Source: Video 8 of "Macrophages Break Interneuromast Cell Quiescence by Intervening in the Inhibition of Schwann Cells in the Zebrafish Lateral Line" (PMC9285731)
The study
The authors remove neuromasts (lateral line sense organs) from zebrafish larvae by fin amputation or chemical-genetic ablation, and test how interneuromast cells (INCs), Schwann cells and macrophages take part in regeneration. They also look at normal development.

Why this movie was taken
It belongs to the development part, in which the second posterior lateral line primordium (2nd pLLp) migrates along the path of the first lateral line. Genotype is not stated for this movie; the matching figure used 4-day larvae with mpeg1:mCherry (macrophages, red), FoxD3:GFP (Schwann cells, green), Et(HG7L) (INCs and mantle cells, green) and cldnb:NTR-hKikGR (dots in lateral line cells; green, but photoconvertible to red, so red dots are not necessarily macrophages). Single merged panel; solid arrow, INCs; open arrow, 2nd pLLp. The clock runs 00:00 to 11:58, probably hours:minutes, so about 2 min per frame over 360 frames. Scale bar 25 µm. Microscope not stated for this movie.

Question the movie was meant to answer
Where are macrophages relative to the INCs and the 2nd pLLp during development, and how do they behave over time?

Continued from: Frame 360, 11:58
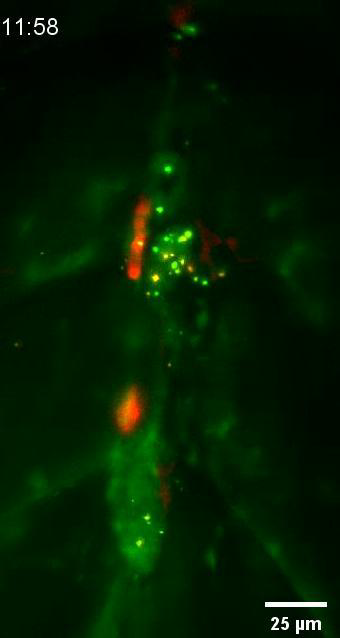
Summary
The zebrafish lateral line keeps interneuromast cells (INCs) as latent progenitors between its sense organs, while a second primordium (2nd pLLp) follows the first one's path. In this movie, mpeg1:mCherry-positive cells patrol both groups for 12 h in two ways. Slow macrophages flank the INCs, strand and primordium, extending, hollowing and touching neighbours, and crawl between the groups at about 3–9 µm/min, toward the primordium (00:52–01:04) or back (05:28–05:50). Brighter, fast cells run the whole path at about 10–30 µm/min, either way, rarely stopping (03:32–03:42, 07:08–07:20, 09:48–10:14). Two outlying puncta are probably engulfed (04:06–04:22, 11:06–11:20).

The INCs hold position with local rearrangement. The primordium scarcely moves in the first hour, then advances slowly and unevenly away from the INCs, 23–30 µm in all against the INCs and side branches. The chevron-like branches point toward the INC side, which is therefore probably the head side, making this tailward migration.

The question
Largely answered for position and behaviour, not for function. Macrophages lie beside or overlap the INCs through most of the movie and visit the 2nd pLLp intermittently, for minutes to over an hour (01:04–02:22). Elsewhere, one or two macrophages are typical within 25 µm of uninjured neuromasts (PMC7820375). Transfers in both directions show that the two groups share visitors. Contact cannot be separated from overlap in depth, identities are often uncertain across 2 min gaps, and one larva without macrophage depletion cannot show what the cells do.

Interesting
1. The fast cells may not be ordinary macrophages: macrophages on the uninjured larval heart average 2.4 µm/min (PMC7604347), whereas mpeg1-positive skin metaphocytes are highly motile and poorly phagocytic (PMC7237208, older fish). Sure of the unbroken runs such as 03:32–03:42, unsure of identity. Test: image every 10 s with vessel, macrophage-specific and metaphocyte markers.

2. At 04:06–04:22 and 11:06–11:20 a punctum moves with a macrophage and then loses signal while its neighbours keep theirs. Fairly sure of uptake; whether the puncta are debris or live-cell material is unknown. Other wrapped puncta survive (05:08 onward). Test: 3D imaging with a phagosome or pH reporter.

3. INC puncta shift from mostly photoconverted KikGR toward the unconverted form. Background in the converted channel also fades strongly, and long-watched macrophages dim while newcomers are bright, so bleaching is a large part; renewed synthesis may add to it. Test: full conversion with a bleaching control and blocked translation.

